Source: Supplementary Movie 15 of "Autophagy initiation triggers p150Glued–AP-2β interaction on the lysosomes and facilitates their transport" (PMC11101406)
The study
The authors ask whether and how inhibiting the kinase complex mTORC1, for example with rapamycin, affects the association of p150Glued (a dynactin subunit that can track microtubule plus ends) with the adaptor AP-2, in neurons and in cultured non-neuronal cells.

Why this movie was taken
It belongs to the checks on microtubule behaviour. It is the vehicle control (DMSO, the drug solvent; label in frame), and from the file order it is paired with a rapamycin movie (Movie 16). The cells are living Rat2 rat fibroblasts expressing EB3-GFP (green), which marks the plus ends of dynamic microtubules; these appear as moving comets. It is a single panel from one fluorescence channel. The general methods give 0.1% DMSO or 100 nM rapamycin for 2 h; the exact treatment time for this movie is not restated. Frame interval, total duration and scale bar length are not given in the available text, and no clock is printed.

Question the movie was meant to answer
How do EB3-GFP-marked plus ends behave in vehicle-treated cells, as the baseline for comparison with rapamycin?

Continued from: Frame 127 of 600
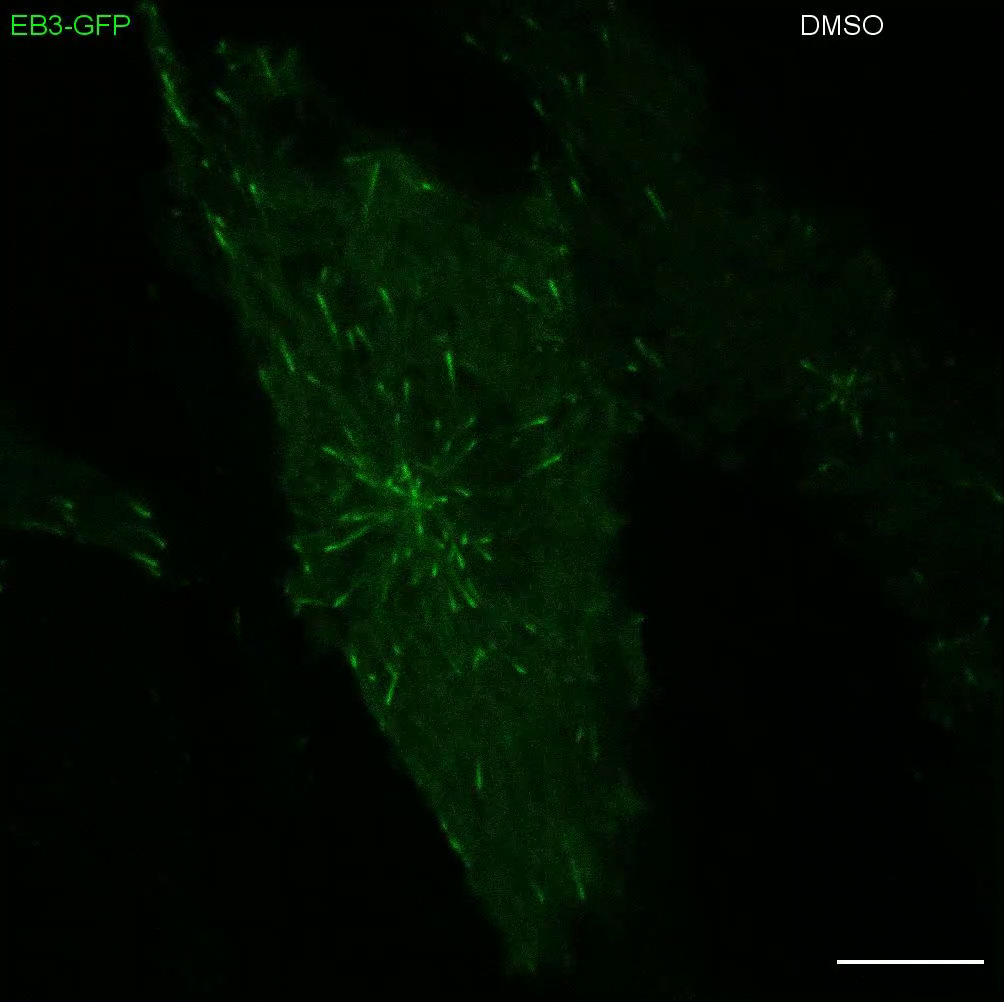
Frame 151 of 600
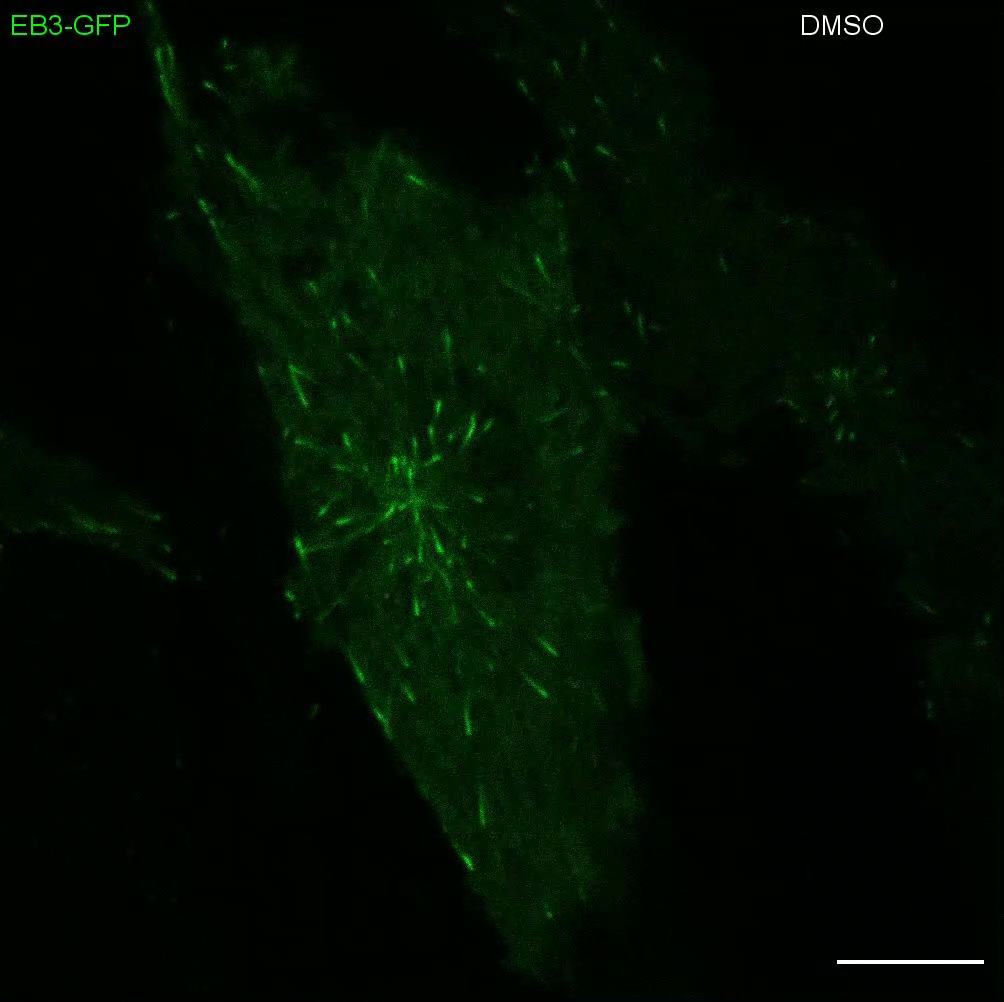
The centrosome now sends short growing ends mainly toward the upper side and the opposite flank, so output has shifted again from the nearer margin. Short EB3-GFP comets separate from the hub there and fan out, while parallel ends below the aster advance toward the tapering end. In the brighter neighbour, short comets leave a dimmer centre, probably because one set of ends disperses before others replace it.

How growth ends depends on place. At the nearer margin, an EB3 patch stays almost still along the edge while another end reaches it from the hub. In other cells EB3 sites on the lattice decay with a half-time of about 2 s [PMC8606533]; without the frame interval, the patch could be one end growing slowly against the cortex, repeated arrivals, or an end that has only just stopped. The two ends heading across to the opposite flank instead dim before reaching the border, suggesting pausing or catastrophe inside the cytoplasm, if they stayed in focus. The bright end near the tapering tip also fades, as earlier leaders did.

Farther up the nearer flank, the suspected hook now looks more like two converging ends.

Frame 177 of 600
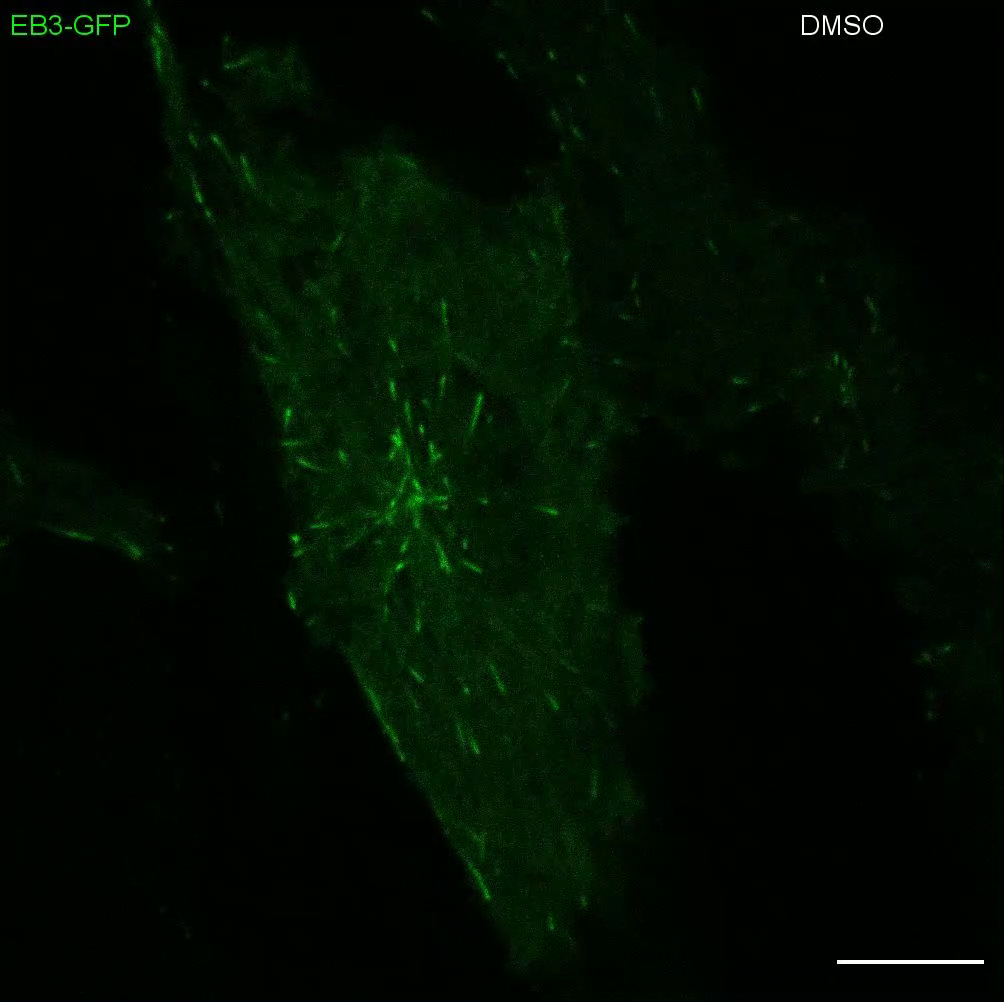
The centrosome keeps supplying growing ends, but its output now favours the cell's long axis. Above the hub, EB3-GFP comets form a narrow file toward the upper margin, while the fan toward the nearer margin thins. In the brighter neighbour, the short-comet cluster also shrinks to a few ends, as after its earlier bursts.

Growth rates differ even here. A long streak above the aster stays bright but advances only slowly, so a long EB3 zone need not mean fast growth; slower GTP hydrolysis or overlapping ends could produce it. Toward the opposite flank, a comet brightens well away from the hub and creeps outward, probably after rescue or a rise into focus.

Along the nearer flank below the aster, ends keep extending toward the tapering tip and merge into long lines, supporting boundary-guided growth. The edge patch higher up breaks into small spots, so its sustaining growth or arrivals are probably waning. The pair once taken for a hook thins and vanishes.

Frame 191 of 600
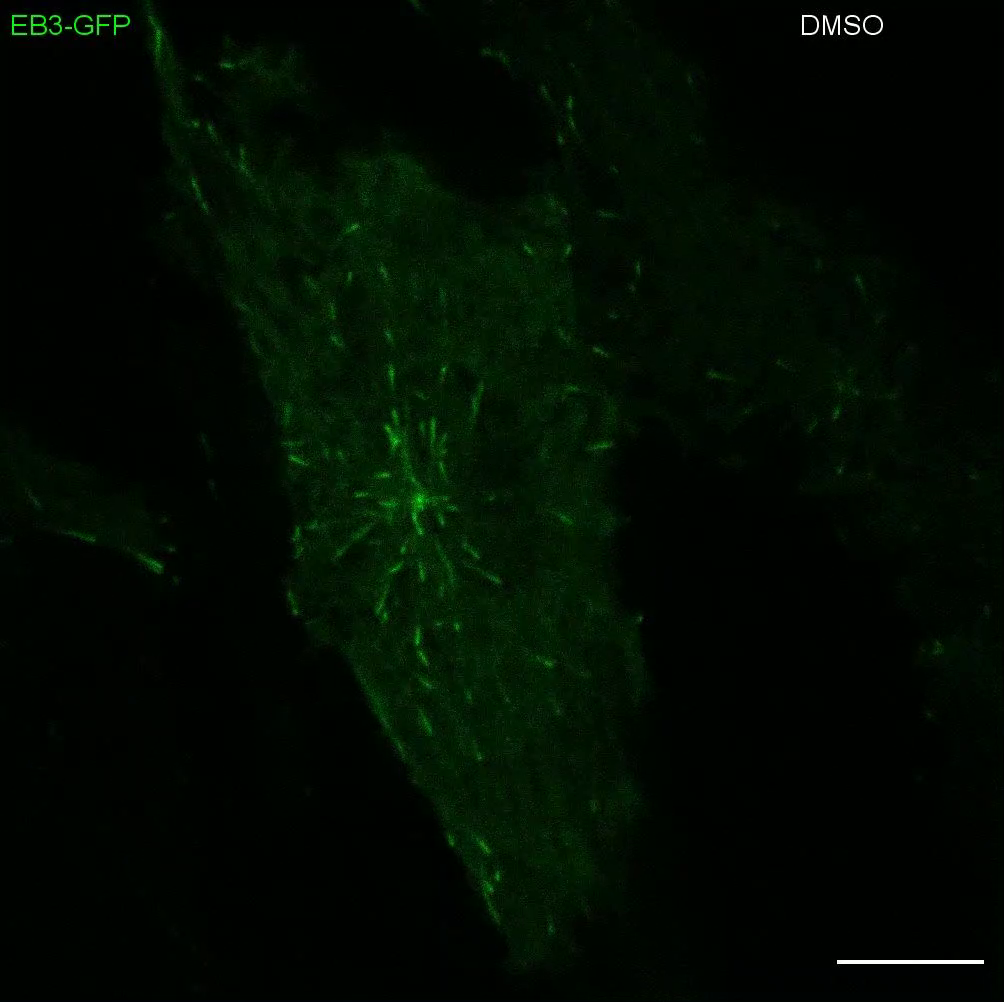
The centrosome returns to launching growing ends in nearly every direction. EB3-GFP gathers at a compact focus, short comets again separate toward the nearer margin, and two parallel ends lengthen above the hub. The preference for the long axis was therefore brief, probably reflecting chance timing of nucleation and regrowth more than a fixed bias. Below the hub, several ends advance toward the tapering tip in single file, perhaps following existing microtubules.

The long streak above the aster still gains little ground and now thins, as expected if its growth is slowing. The comet suspected of rescue near the opposite flank keeps creeping outward, so it was a growing end. Along the lower nearer flank, the long line near the tip resolves into separate comets, so it was probably several ends sharing a path.

In the brighter neighbour, a faint star reforms at the focus, while in the cell beside the nearer margin, growing ends press farther into its process tip.

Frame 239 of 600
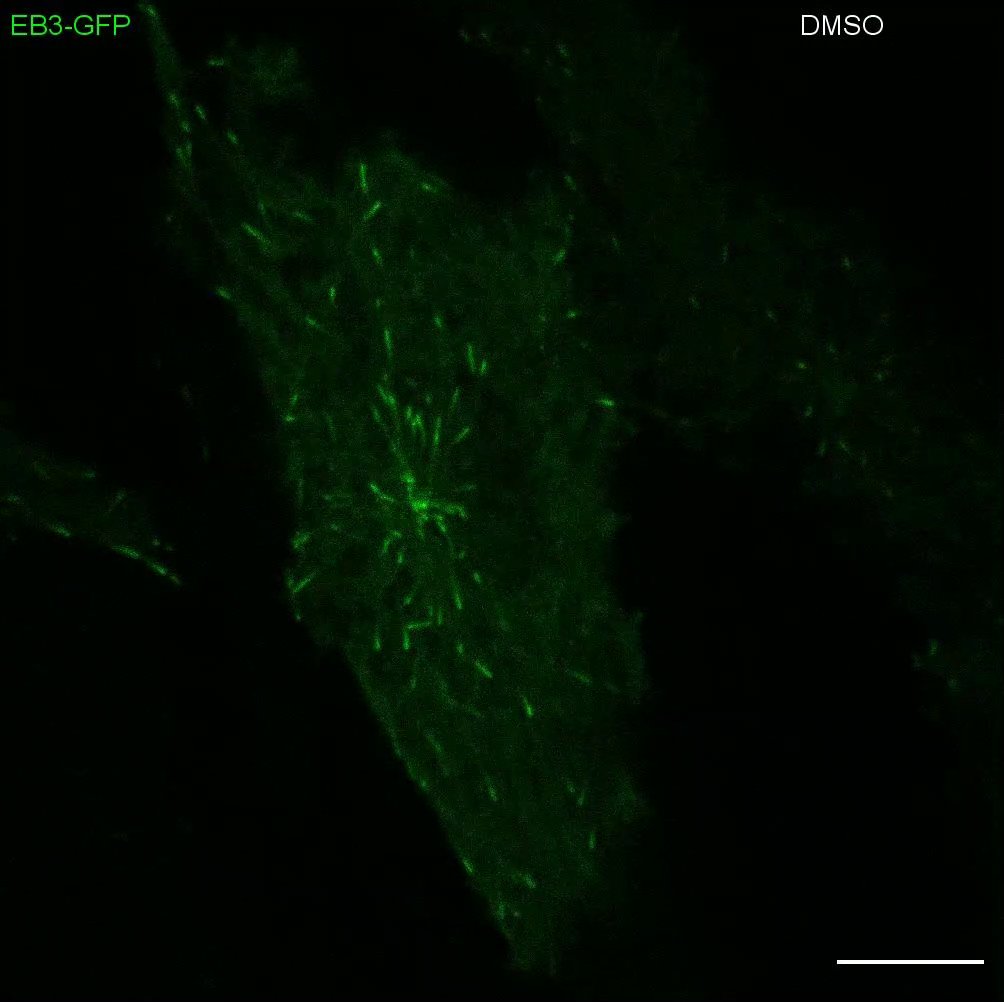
The centrosome keeps putting out growing ends, and their fate depends on direction. Above the hub, EB3-GFP comets form a near-even row and then advance together as a fan, so these ends must have started at similar times or be advancing at similar rates, though chance alone could align a few. Toward the opposite flank, short comets crowd beside the hub throughout, but few are seen travelling on into the comet-poor region. Many probably stop early or turn out of the focal plane there, which fits an obstacle such as the nucleus; the diffuse EB3-GFP is also dimmer in an oval there.

Farther out, more ends approach the upper margin, and the tapering end carries comets across its width as well as along its nearer edge. A new end reaches the nearer margin, supporting repeated arrivals as one source of persistent EB3 there. Below the hub, one end lies sideways across the downward array, probably on a bent or crossing microtubule. The brighter neighbour's star reforms, then disperses again.

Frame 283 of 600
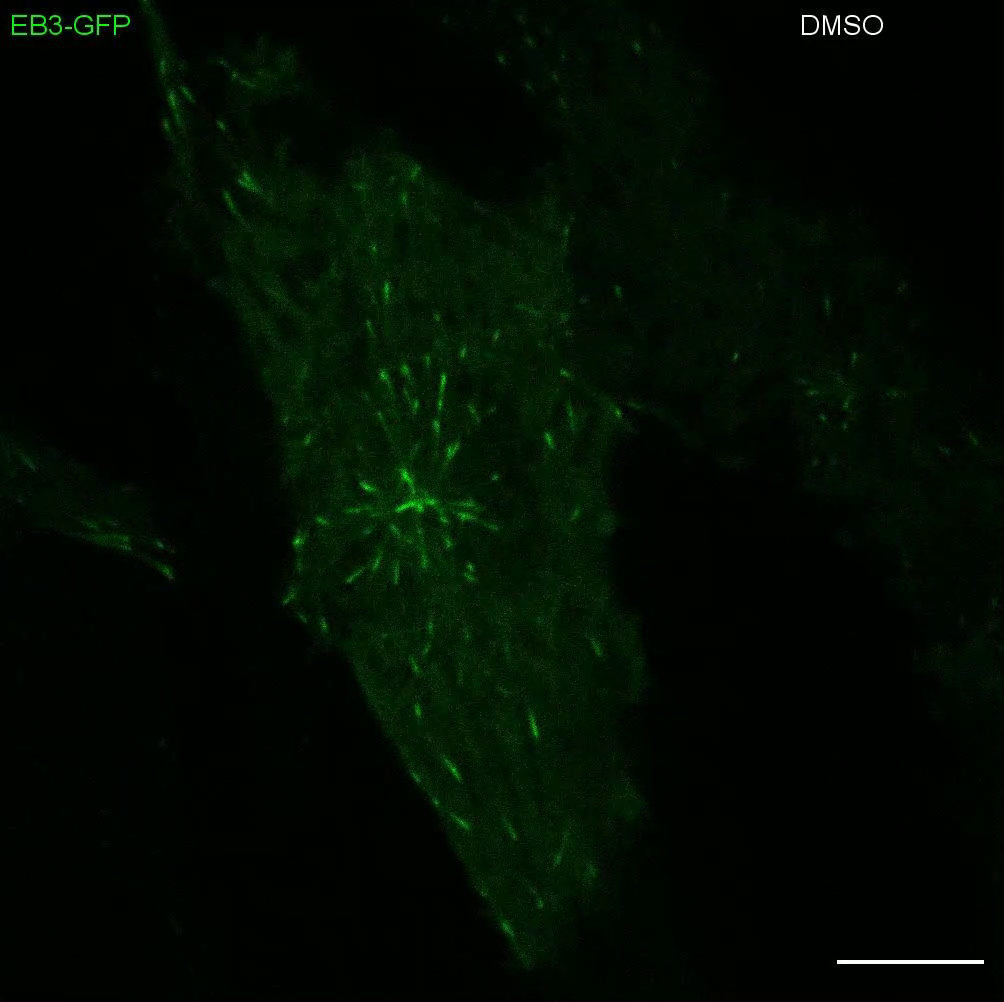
The centrosome swings its output from upward and sideways to a broad fan toward the nearer margin and the tapering end. First, EB3-GFP at the hub stretches into a bar as growing ends leave toward both flanks; then short comets separate below it in a half-ring. A small EB3 spot stays just above the main focus while comets move past. It could be a second nucleating site, such as a separated centriole, but nothing here labels centrioles.

Above the hub, the fan is replenished at much the same distance, yet fewer ends fill the zone beyond it by the end, so many probably pause or shrink before reaching the upper margin. Beyond the comet-poor region, ends now lie mostly along the cell's axis, again fitting deflection around a nucleus.

At the nearer margin, an EB3 spot persists at one place, as the earlier patch did. The brighter neighbour's star forms, thins and forms again.

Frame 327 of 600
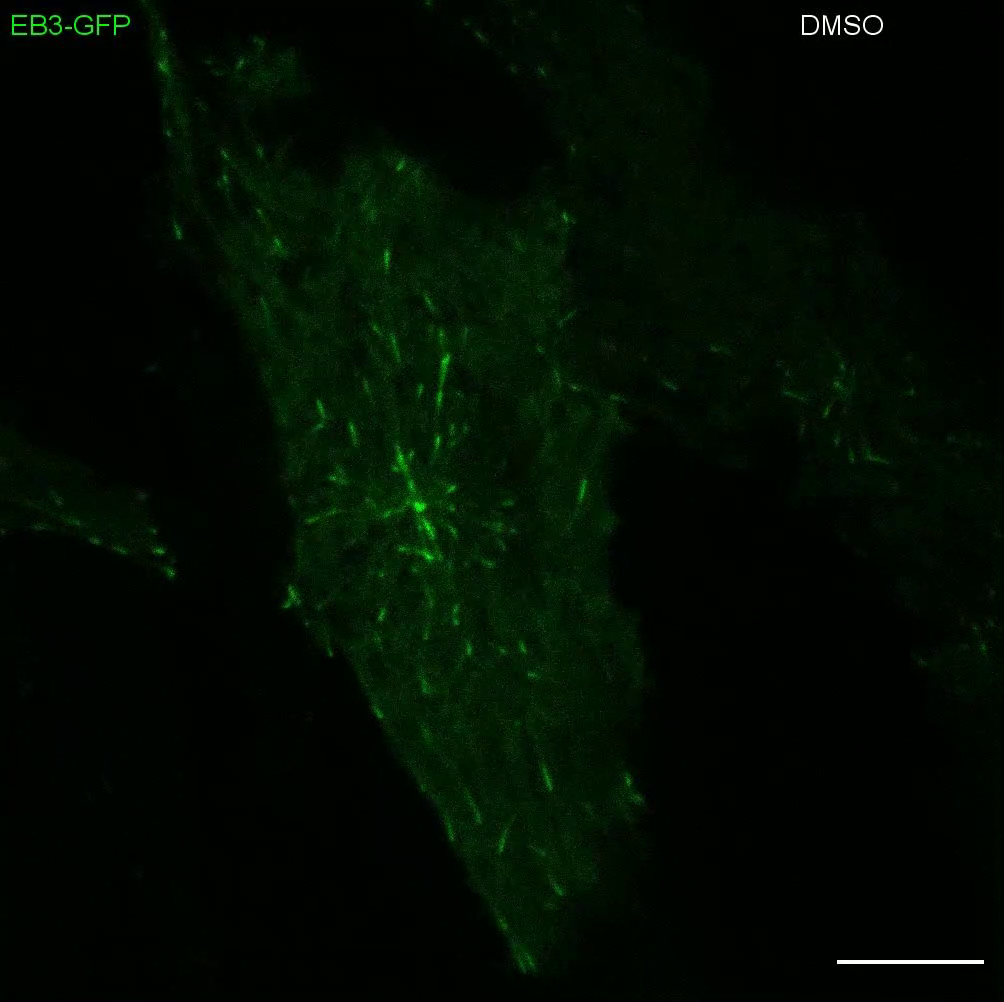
The centrosome turns its output from flank-to-flank to the cell's long axis. The EB3-GFP bar across the hub gives way to a streak running through it, up one side and down the other. The spot above the focus lengthens within this streak, so it now looks more like ends sharing one path than a second nucleating site.

Toward the opposite flank, the rays splay and their leading ends move well out into the comet-poor region, advancing at the pace usual in this cell, while beyond them one end brightens, lengthens and grows up the cell's axis. Microtubules can therefore grow through this region. The diffuse EB3-GFP is still dimmer there, as over a nucleus, so they probably pass above or below one.

Above the hub, the long streak shifts only slightly and is beaded at times, favouring several ends on one track over one long EB3 zone.

At the nearer margin, an end runs along the boundary into a corner a little nearer the tapering end than the earlier patch, and the EB3 already there becomes forked. This arrival therefore probably helps renew the signal. Several growing ends also reach the tapering tip, so its supply has recovered.

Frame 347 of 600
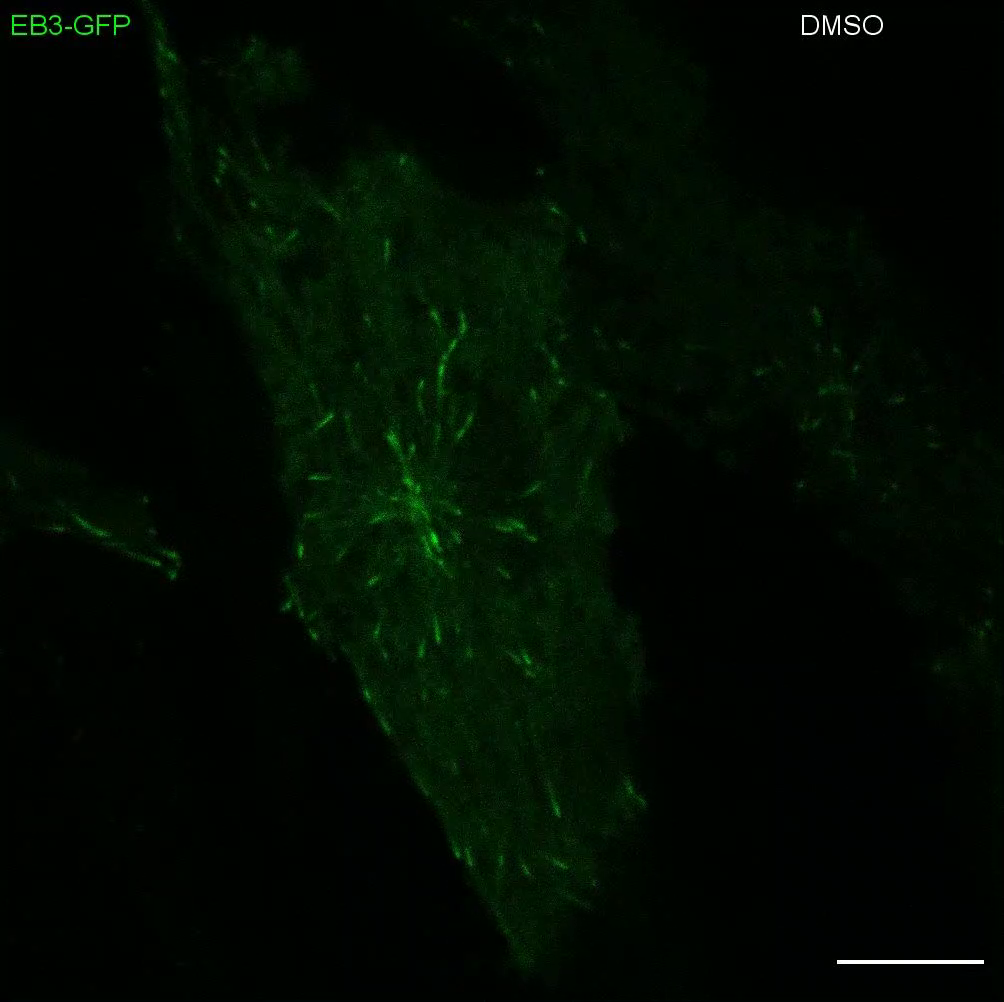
The centrosome's compact EB3-GFP focus disperses into a file of separate comets along the cell's long axis, as expected when started ends elongate faster than they are replaced. Above the hub, the long streak that had barely moved extends at its far end, curves toward the opposite flank and becomes forked there, further support for several ends sharing a track and then diverging.

Toward the opposite flank, short comets give way to a few longer ones farther out, so growth continues across the comet-poor region, probably above or below whatever fills it. The end running up the axis beyond it dims. Above the nearer flank, one end lies across the radial direction and barely advances, probably on a bent microtubule.

The tapering tip loses its bright EB3 again, while a row of ends spans the cell behind it. Yet EB3 persists at a corner on the opposite lower margin, so cortical sites differ in how long growing ends remain. In the neighbouring process, EB3 curls around the tip, probably as ends bend along its membrane.

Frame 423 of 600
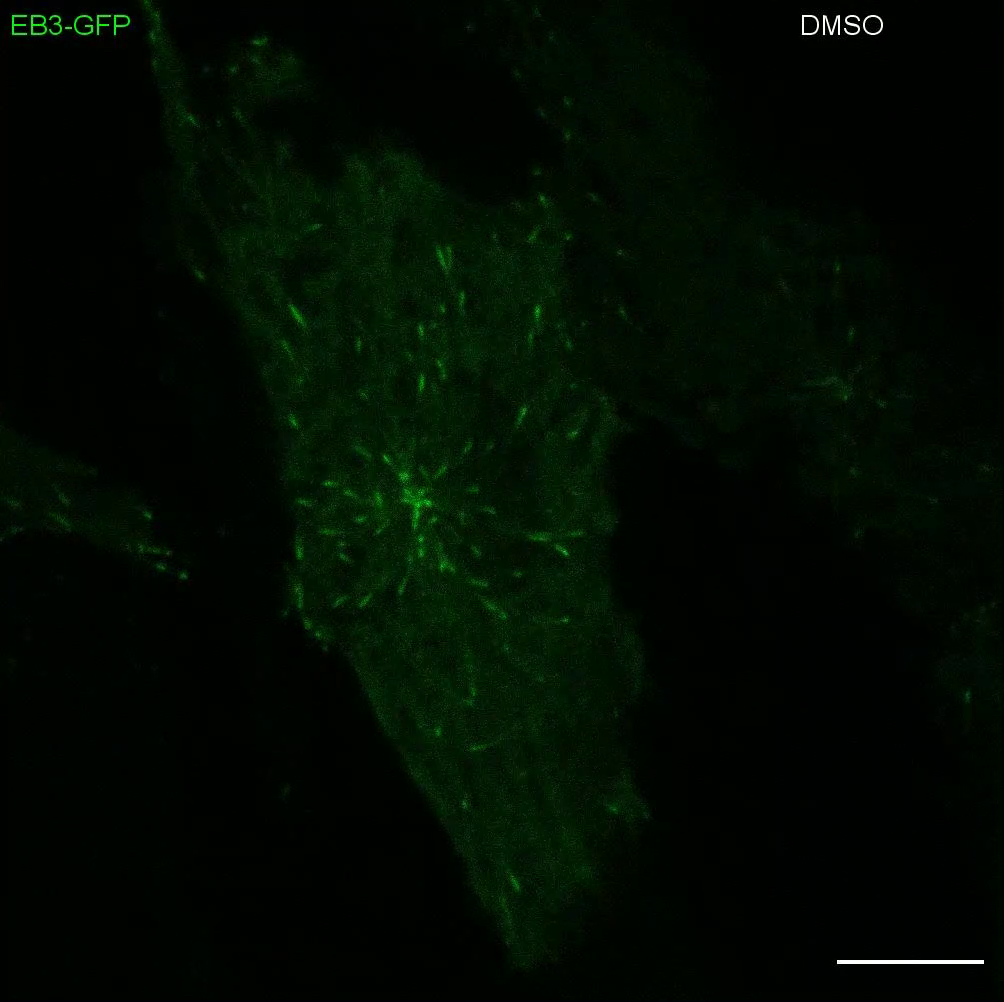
The centrosome returns from a file along the long axis to a dense radial array of short ends. The axial streak breaks into short rays, and then EB3-GFP comets crowd around a compact focus and spread most thickly toward the nearer margin. Above the hub, the forked streak comes apart into separate comets, its two leading ends advancing as a close pair. This supports several microtubules sharing a track, so its earlier slow shift was probably not one end's growth rate.

Several ends now extend through the comet-poor region, close to the opposite border. The diffuse EB3-GFP there nevertheless stays dimmer than around it, so a nucleus with microtubules growing above or below it still fits best.

The tapering end empties again: one end nears the tip and then fades, the row spanning the cell thins to a few comets, and the file along its nearer edge disappears. Another end there lies crosswise, probably on a bent microtubule. EB3 comes and goes at several sites around the nearer-margin corner but fades at the opposite lower one, so the latter was only temporarily sustained. In the brighter neighbour, scattered comets give way to a new compact focus.

